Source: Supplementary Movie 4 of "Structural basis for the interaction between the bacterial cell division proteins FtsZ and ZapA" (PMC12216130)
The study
The authors use cryo-electron microscopy, crystallography and high-speed atomic force microscopy (HS-AFM) to study how purified Klebsiella pneumoniae FtsZ, a tubulin homolog that polymerizes into protofilaments, interacts with the FtsZ-associated protein ZapA.

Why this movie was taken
It is the wide-field HS-AFM view of FtsZ with ZapA. There are no cells and no fluorescent labels. FtsZ filaments were first adsorbed alone onto mica, then ZapA was added to the observation solution (1 mM GMPCPP, a nucleotide; 27 µM ZapA). Tapping-mode AFM in buffer at room temperature maps surface height; in this kind of colour scale, brighter normally means higher. Images were tilt-corrected and smoothed; each is built up by a scanning tip, so horizontal streaks can be scan noise. Single panel, 1 frame per second, printed clock 0 to 65 s, scale bar 150 nm (field roughly 0.7 µm wide). The clock does not state the time since ZapA was added.

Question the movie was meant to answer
How do the FtsZ filaments and ZapA look and behave on the surface over time, and does any association between them change from frame to frame?

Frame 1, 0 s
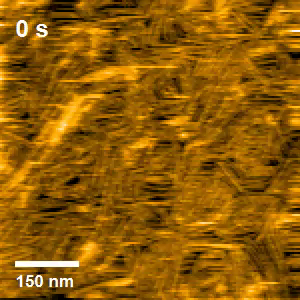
FtsZ, the bacterial tubulin homolog, stacks head to tail into protofilaments with nucleotide at each subunit interface, and in dividing cells these filaments build the Z ring. ZapA is known from other work to form tetramers with FtsZ-binding heads at both ends, which lets it bridge and align neighbouring filaments. Here GMPCPP, a slowly hydrolysed GTP analog, should favour assembled FtsZ and limit nucleotide-driven turnover, so the experiment can ask whether ZapA stays attached or comes and goes on filaments already lying on mica.

At the start, FtsZ appears to form a crowded, locally aligned layer: fine parallel lines run in differently oriented patches, meeting at angles and leaving low gaps, clearest on the right side of the field. Above this layer, a gently curved, interrupted ridge extends for roughly 400 nm. At tens of nanometres across, it is much broader than a single protofilament, even allowing for tip broadening, so it is probably several filaments associated side by side, possibly decorated or bridged by ZapA. Shorter raised patches elsewhere could be similar assemblies or bound protein. Height alone cannot identify ZapA, and FtsZ can also bundle without it. One frame cannot show exchange; whether these raised structures persist, shift or disappear will be the informative part.

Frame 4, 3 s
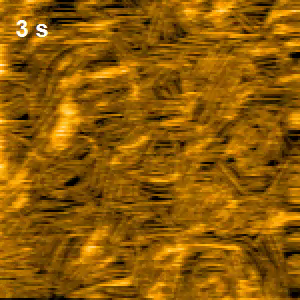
The FtsZ layer on the mica holds its arrangement while the raised material above it reorganises within seconds, so the two are bound with very different stability. The straight filaments meeting at an angle on the right, and the low gaps beside them, keep their positions and orientations, as expected for surface-adsorbed GMPCPP filaments.

The long ridge, by contrast, is nearly continuous at 1 s. By 2 s its stretch toward the lower left has lost height, and by 3 s it is a compact mound about 100 nm long, with a separate, narrower arm above it and patches beyond its former lower end. Curved, parallel filaments beside it have also become easier to trace.

This loss without visible breakup of the layer below probably reflects ZapA or loosely attached FtsZ–ZapA material detaching or shifting. It weakens the earlier idea of a firmly crosslinked bundle. Tip forces could contribute, and height cannot separate ZapA exchange from movement of loosely held filaments.

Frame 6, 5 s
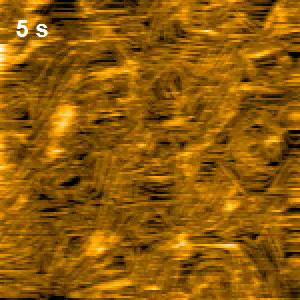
Raised material keeps coming off the FtsZ layer piece by piece, while some builds up elsewhere, which looks more like redistribution or exchange than simple loss. The remnant of the long ridge separates a small lower fragment by 4 s. By 5 s its main body has shortened to roughly 75 nm, and the patch between it and the upper arm has largely faded, leaving fine parallel filaments visible there. The patches beyond the ridge's former lower end also lose height.

Meanwhile, material becomes higher at the upper left edge, and broken segments to the right of centre join into a more continuous strip following the local filament direction. ZapA binding and releasing at many sites would probably produce this mix, but loose FtsZ filaments resettling, or being pushed by the tip, could too.

The angled filaments and the persistent low gaps stay in place, supporting a stably adsorbed FtsZ layer beneath a labile one.

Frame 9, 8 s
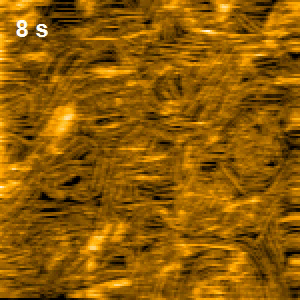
Raised protein on the FtsZ layer keeps changing site by site, but the remnant of the long ridge has stopped shrinking. Its main body persists, and by 7 to 8 s the small lower fragment is nearly rejoined to it, making an assembly over 100 nm long that lies along the neighbouring filaments. The 5 s reading of steady piecemeal loss therefore does not hold here. Near the lower left, a compact patch resolves from 6 s into parallel elongated pieces, also following the filament direction. The underlying lattice probably guides this material, as ZapA decorating or bridging filaments would, though a second layer of FtsZ could align similarly.

Other sites lose height: the upper left edge, and the strip right of centre, which gives way to fine parallel filaments by 7 s, so its joining was short-lived. A patch above the angled filaments also fades, while the left edge lower down gains height. Stable gaps and angled filaments still favour labile binding over FtsZ disassembly, with tip disturbance not excluded.

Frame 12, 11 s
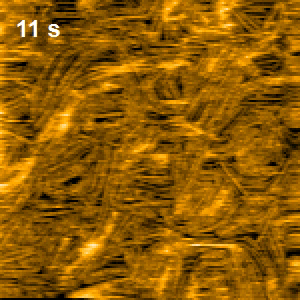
The raised protein is now drawing out along the FtsZ filaments, so material returns to places where it was recently lost. At 10 s the long-ridge remnant gains a narrow, curved extension toward the former upper arm, reaching about 200 nm overall. By 11 s this extension has broken up, leaving a body of roughly 150 nm and a separate patch ahead. The small lower fragment has faded, so its near-rejoining at 8 s did not last.

At the lower left, side-by-side pieces rearrange into one tapered streak almost 190 nm long, and the left-edge material also sharpens into a filament-aligned strip. ZapA rebinding along filaments or bridging neighbours would probably produce such reversible, lattice-guided growth, but loose FtsZ filaments sliding or settling, perhaps nudged by the tip, fit too.

Near the angled filaments, one patch appears by 9 s and fades by 11 s as others rise beside them. These filaments and the low gaps stay put, again placing turnover mainly above the adsorbed layer.

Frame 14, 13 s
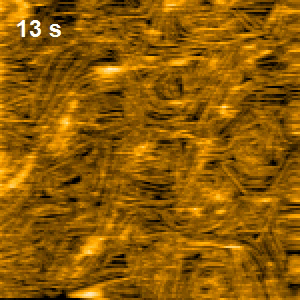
Two of the raised assemblies now draw back from their extensions toward compact cores, reversing the lengthening seen up to 11 s, while the left-edge strip keeps its length of over 100 nm along the FtsZ filaments. The long-ridge remnant broadens at 12 s into what look like two side-by-side strands, then by 13 s loses its lower-left end, leaving about 120 nm. The strip ahead of it condenses into a mound roughly 60 nm long. The lower-left streak loses its tail first, then its narrow upper arm, but its thick middle stays in place.

In these two assemblies the core outlasts the ends. Probably more bonds hold material there, as when several ZapA tetramers bridge the same filaments, while ends detach easily; stacked FtsZ with loose, tip-sensitive ends would look similar. The intact left-edge strip shows that this retraction is local and not a change in binding everywhere.

Elsewhere, a new patch appears between 12 and 13 s on the parallel filaments right of centre, and the elongated patches beside the angled filaments break into small spots. Those angled filaments and the main gaps persist, so the adsorbed FtsZ still shows no sign of disassembly.

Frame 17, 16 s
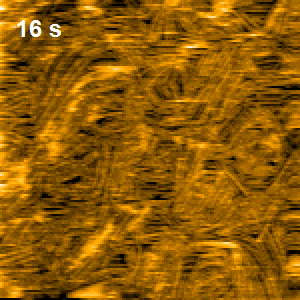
Raised protein reassembles along FtsZ paths it had recently left, so the draw-back seen at 13 s was temporary. The mound and the long-ridge remnant are still separate at 14 s, begin to join at 15 s, and by 16 s form a curved strand of about 200 nm, continued below by a patchier stretch. This nearly retraces the original ridge. However, the remnant's former peak has flattened, which weakens my idea that cores outlast their ends.

At the lower left, the compact core extends into a straight rod of roughly 150 nm, and a shorter, nearly parallel strip develops beside it. Repeated growth along the same lines suggests that the adsorbed filaments provide a template, probably through ZapA rebinding or bridging; loose FtsZ filaments resettling could look the same.

Spots near the angled filaments disappear, exposing fine parallel FtsZ beneath, while the left-edge strips lose their alignment. The angled filaments and main gaps again stay put.

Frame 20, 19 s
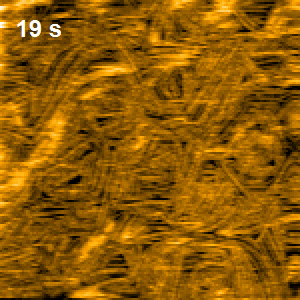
Raised protein now builds along the lower part of the long-ridge path while the middle loses height, so the strand rebuilt at 16 s splits again. The patchy lower stretch thickens at 17 s, connects with the left-edge material at 18 s, and by 19 s forms a better-defined band roughly 200 nm long. The upper arm persists, but fine parallel FtsZ filaments show through between it and the band.

Reoccupation of the same curved path supports the template idea and shows that separate assemblies can link along it. ZapA binding locally and bridging neighbouring filaments would probably produce this, but sliding or resettling of a loose FtsZ bundle, perhaps aided by the tip, remains possible; one-second sampling cannot distinguish transport from local release and rebinding.

The lower-left rod narrows, then shortens by 19 s, and its parallel neighbour breaks down to a patch. The angled filaments and main gaps persist, so the adsorbed FtsZ still appears stable.

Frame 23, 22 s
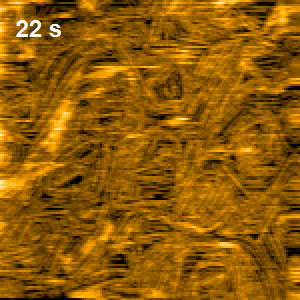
The long-ridge assembly separates again, and its upper part consolidates instead of dispersing. At 20 s the band still runs about 200 nm toward the left edge. By 21 s a break opens near its lower end, and by 22 s a compact rod of roughly 120 nm remains, while the left-edge material forms a separate strip at a different angle. The rod's upper end lies about 30 nm farther along the curved path than at 19 s, while its lower connection is lost. Sliding of a loose FtsZ bundle could produce this, as could ZapA binding at one end and releasing at the other.

The lower-left rod extends again to about 150 nm at 20 s, thins, then breaks into low patches by 22 s. The short strip beneath the upper arm also lengthens, then fades, though the arm itself persists. These differing lifetimes suggest local binding changes rather than field-wide loss, with tip disturbance still possible. The angled filaments and main gaps remain in place.

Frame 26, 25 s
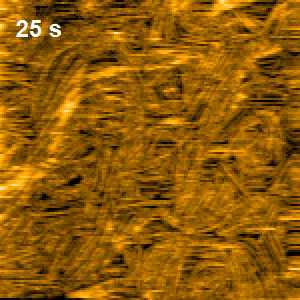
The raised assembly extends at both ends and reconnects most of the original ridge path, so the break seen at 22 s was temporary. By 23 s the rod's lower end reaches the left-edge strip. By 24 s it is narrower and roughly 200 nm long, with its upper end approaching the upper arm. Growth at both ends argues against simple sliding of a fixed-length bundle, which I considered at 22 s. ZapA binding along templating filaments would probably fit better, though strands slipping past one another could also make a bundle longer and thinner.

By 25 s the rod loses height near its lower end, leaving a higher middle and a small fragment below. The upper arm, meanwhile, reaches farther as a thin, patchy strip about 250 nm long.

The lower-left patches fade, revealing intact parallel FtsZ filaments. The angled filaments and main gaps persist, so local gain and loss still occur over a stable adsorbed layer, with tip disturbance not excluded.

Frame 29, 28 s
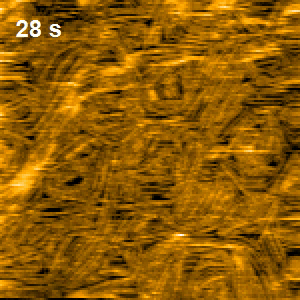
The raised assembly thickens briefly, then loses its middle as the protein beside it realigns, so the connection rebuilt by 25 s is again short-lived. At 26 s the rod is broader and higher and meets the fragment below it. By 27 s its lower half has gone, leaving a compact patch, and by 28 s that patch is lower, with fine strands running along the vacated path.

Meanwhile the left-edge strip condenses at 26 s, then extends upward into a band of roughly 150 nm that follows the ridge path more closely than its shallower angle at 25 s. Capture by the underlying FtsZ, probably through ZapA bridges, would explain this turn; a loose FtsZ bundle swinging into place, or pushed by the tip, could too.

A thin curved strand, faint at 26 s, becomes clear beneath the upper arm by 28 s, while the arm breaks into offset pieces. This suggests a bundle splaying into separate strands, though local ZapA exchange remains possible. The angled filaments and main gaps persist.

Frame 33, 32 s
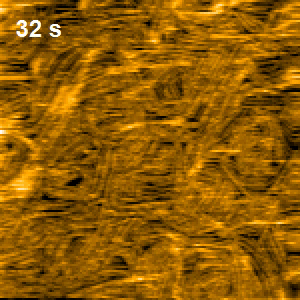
Raised protein regroups into a thicker, better-ordered assembly on the long-ridge path. The compact patch left at 28 s narrows, splays at 30 s, then by 31 to 32 s becomes a broad body of nearly 100 nm with fine lengthwise strands. A thin extension from its upper end brings it to about 180 nm. This extension follows the steeper adjacent FtsZ filaments rather than the upper arm, while the curved strand that was clear at 28 s has gone by 30 s. The strands suggest several filaments gathering side by side, probably through ZapA bridges, though FtsZ bundling alone could look similar.

The left-edge band shortens, regrows upward by 31 s, then retracts to a mound. A curved strand arches beside it at 32 s, crossing the local filament direction. It may be a loosely held FtsZ filament or bundle, so not all raised material follows the template; tip displacement remains possible.

Above the angled filaments, where FtsZ lies in a ring-shaped swirl, a raised patch present from 29 to 30 s becomes a curved arc at 31 s and is gone by 32 s. Tightly curved filaments can thus also hold raised protein, but only briefly here. The angled filaments and main gaps persist.

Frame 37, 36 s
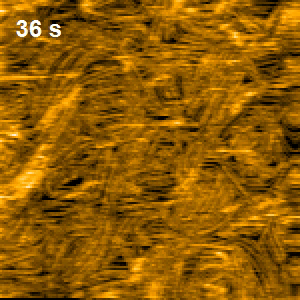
The upper arm, which had carried raised protein in every frame so far, empties between 33 and 34 s and exposes fine FtsZ filaments, so even a long-held site can clear within about a second. Many ZapA contacts failing together, or a whole strand lifting off, would explain such a step better than slow one-by-one release.

The assembly beside it, on the long-ridge path, thins and lengthens while the left-edge mound grows toward it. The thin upper extension retracts by 33 s, leaving a broad body whose lower end tapers along the local filaments through 35 s. By 36 s the body has become a narrow rod of about 130 nm, and the mound a band of similar length, with a gap of roughly 50 nm between them. Strands may gather side by side and then slip past one another, with weak, short-lived ZapA bridges permitting this; ZapA release along the flanks and rebinding at the ends would look similar.

The curved strand that crossed the template is gone by 33 s, consistent with weak attachment. Short aligned strips appear beside the lower-left gap and the steep filaments to the right. The angled filaments and main gaps persist, so gain and loss remain local, with tip disturbance not excluded.

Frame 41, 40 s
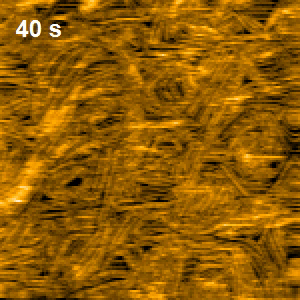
The raised assembly on the long-ridge path gathers material at its lower end while its upper end stays in place, thins and frays. By 37 s the narrow rod looks like two offset, overlapping pieces. The lower piece then thickens and its end advances about 40 nm down the path by 40 s, so the whole assembly lengthens from roughly 100 to 140 nm, with a body of about 90 nm and a thin forked extension above. Because only the lower end moves, addition there, probably ZapA bridging onto filaments already lying along the path, fits better than sliding of a fixed-length bundle, though strands slipping past one another could also lengthen it. The fork suggests filaments that are not bridged at the upper end.

The left-edge band does not reach it, so the approach noted at 36 s did not lead to joining. Its upper end splits at 37 s into side-by-side strands and the band narrows, leaving a separate patch in the gap by 40 s. Weak lateral bonds would explain this, though tip disturbance remains possible.

On the steep filaments to the right, a strip draws out to over 100 nm at 37 s, then thickens and shrinks by 40 s. The strip beside the lower-left gap fades by 38 s, and a patch right of centre by 39 s. The angled filaments and main gaps persist, so the adsorbed FtsZ remains stable.

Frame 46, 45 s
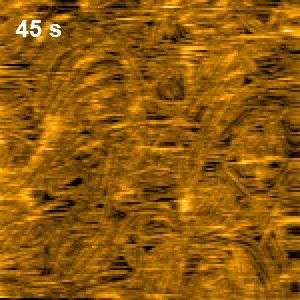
The raised assembly on the long-ridge path sheds much of its height, then redraws as a narrow strand farther down the same path. Its forked upper extension breaks up from 42 s, and by 44 s the body is a faint, compact patch. At 45 s a rod of roughly 140 nm runs from that patch down into the former gap, while fine parallel FtsZ filaments show where its upper end lay. The left-edge band thins and fragments from 42 s, leaving only low patches near its former lower end. ZapA releasing above and binding below would probably produce this, but so would remnants of both assemblies, loosely held, slipping into the gap, perhaps with help from the tip.

The net loss is concentrated here: raised protein on and beside this path covers less than half the area it did at 36 to 41 s, while in the rest of the field it falls only slightly. New patches still form there. A short strip below right of centre appears at 41 s and fades by 43 s, and a compact mound rises nearby at 44 to 45 s. The sudden clearing is thus mostly that of one large assembly coming apart. The angled filaments and main gaps persist, again placing the turnover above the adsorbed FtsZ.

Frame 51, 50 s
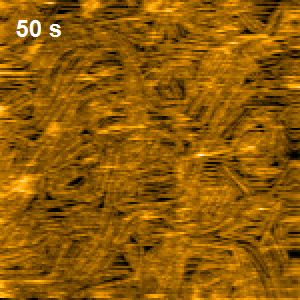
The assembly on the long-ridge path keeps losing raised protein, leaving two separated remnants. The rod drawn at 45 s breaks by 46 s, when its middle loses height first. A broken strand partly reconnects it at 48 s, but by 50 s only a patch of roughly 30 nm remains at its upper end, with fine parallel FtsZ showing through the vacated stretch. At the left edge, material condenses into a mound of about 60 nm. ZapA release would probably weaken the contacts between strands here, while local recapture could build the mound; fragments slipping there, or being pushed by the tip, would look similar.

Other sites differ in lifetime. A strip to the right of the remnant forms by 46 s and survives, with changing thickness, to 50 s. A thin strand below right of centre appears at 47 s and fades by 50 s, as does a central patch by 49 s. The angled filaments and main gaps persist, so the adsorbed FtsZ outlasts even this extended loss above it.

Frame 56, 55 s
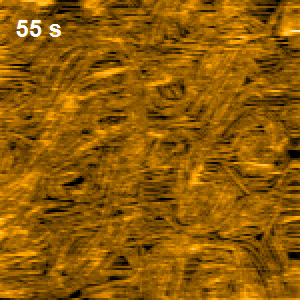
Raised protein returns to the upper part of the long-ridge path after the prolonged loss to 50 s, so the FtsZ beneath can still hold it. The 30 nm remnant gains height at 51 s, then disperses by 52 s. By 53 s a curved strand of roughly 130 nm occupies the upper-arm region, and at 54 s it breaks into an upper strip and patches. By 55 s the strip is still about 90 nm long, and a patch of about 40 nm lies below it, with weaker ones farther down the path.

Because the old remnant vanished before the strand formed elsewhere, growth from that remnant is unlikely. Fresh ZapA capture, probably bridging neighbouring filaments, fits better, though loose FtsZ settling from solution or shifted by the tip could look similar.

The left-edge mound meanwhile spreads into lower, filament-aligned streaks, and a short patch rises near the angled filaments at 54 to 55 s. Those filaments and the main gaps persist, so the adsorbed layer still appears stable.

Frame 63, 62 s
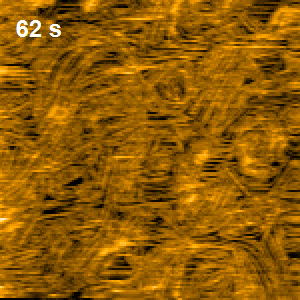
The FtsZ layer now holds raised protein on the long-ridge path mainly as one durable mound and one thin strip, with bare filaments between them. The patch seen at 55 s thickens into a mound of roughly 60 nm by 57 s, creeps about 20 nm down the path by 60 s and survives, lower, at 62 s. ZapA bridging several filaments would probably give such lasting, mobile attachment; a small clump of FtsZ nudged by the tip could behave similarly.

The upper strip shortens and loses height from 57 to 58 s but does not disappear. From 59 to 62 s it is again a narrow strip on the same filaments, lying farther out along the path than at 55 s. Loss at its inner end with regain at its outer end would fit ZapA exchange along one filament track, or a thin strand sliding outward. The mound and strip never join.

Elsewhere turnover stays fast. The patch near the angled filaments vanishes by 56 s, a strip occupies that region at 60 s, and separate patches lie there at 62 s. A strand of about 70 nm appears beside a lower gap only at 62 s. Material beside the lower-left gaps comes and goes around 57 to 58 s, after which the gaps reappear unchanged, supporting reversible binding over stable FtsZ.

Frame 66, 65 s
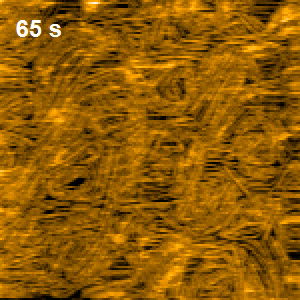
Raised protein still exchanges site by site over an FtsZ layer that keeps its arrangement to the end of the movie, but there is now much less of it. The strand that appeared beside the lower gap at 62 s breaks up by 63 s. A compact patch rises near its upper end at 64 s and shrinks to about 30 nm at 65 s. The patches around the angled filaments fade by 64 s, exposing fine parallel FtsZ, while material nearer the bottom of the field draws out by 65 s into a filament-aligned strip of roughly 100 nm. The durable mound on the long-ridge path regains height at 63 to 64 s, then lowers again, so even this site gains and loses material about 10 s after it formed.

The angled filaments and main gaps last all 65 s. Raised protein covers only about a third of the area it did in the first 10 s, although small patches still come and go. Weak, reversible ZapA binding that briefly bridges stable filaments fits the exchange. It does not by itself explain the net loss, for which departure of loosely held FtsZ–ZapA bundles, or their removal by the tip, are possible reasons; height alone cannot tell them apart.

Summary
FtsZ stacks head to tail into protofilaments, and GMPCPP, which is hydrolysed slowly, should keep them assembled. ZapA tetramers are known from other work to bridge neighbouring filaments [PMC12754632]. Here FtsZ forms a crowded, locally aligned layer on mica whose straight filaments, meeting at angles, and main low gaps last from 0 to 65 s. Apart from a shared drift of about 10 nm, the filament pattern is recognisably the same in every region at the start and end.

Above it, raised protein behaves on two time scales. Small patches typically last about 3 s. A few larger sites stay occupied far longer while their shape changes every second: the lower-left site to about 25 s, the upper arm to 33 s, the left-edge site for about 50 s and the main body of the long ridge to 51 s. That body also shifts roughly 100 nm up its curved path between 17 and 32 s and most of the way back by 50 s. Once emptied, the lower-left site stays almost bare. The ridge path is partly refilled at 53 s, first as a strand, then as a mound that lasts to the end and a thin strip above it. Overall, the raised area falls to about a third of its starting value.

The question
The movie answers this partly. It clearly shows stable FtsZ beneath raised material that changes from frame to frame: compare 0, 3, 16, 25, 34, 45 and 65 s. Local gain and loss fit dynamic ZapA association. In a reconstituted E. coli system, single ZapA molecules stayed on FtsZ bundles for about 1 s, with half-recovery in about 3 s [PMC6917738]. If similar here, the sites lasting tens of seconds would be many molecules exchanging continually.

The movie does not identify ZapA. Height cannot separate it from loose FtsZ, individual tetramers are not resolved, and one-second sampling cannot distinguish sliding from release and rebinding. It contains no FtsZ-only period. In the study's companion movie of FtsZ-F2A under the same ZapA conditions, reported to show no ZapA binding, the layer lacks such long raised assemblies, which favours a ZapA-dependent origin. That comparison uses another surface and height scale.

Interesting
First, net loss accompanies the exchange. It is not a simple change in contrast, since fine filaments and gaps keep their contrast. With ZapA still in solution, simple reversible binding need not decline. Loosely held FtsZ–ZapA bundles may leave, or the tip may remove them. The loss is clear and the cause uncertain. Pausing the scan, then imaging the same and an unscanned area at several tip forces, would separate these.

Second, one curved path holds raised protein longest and is refilled after it empties, and its main body shifts back and forth along it. The filaments there may be spaced or oriented favourably for ZapA bridging, or a loose bundle may diffuse along a groove. I have low confidence in either. Mapping occupancy against filament spacing, with bridging-deficient ZapA and FtsZ-only controls, and faster imaging would help.

Third, a small closed outline of roughly 60 nm, right of the upper arm, appears at 0, 13, 25, 45 and 65 s, while its interior changes height. It could be a tightly curved FtsZ filament or merely a gap between filaments that traps protein. The persistence is convincing, the identity is not. Higher-resolution HS-AFM before and after ZapA addition would distinguish these.

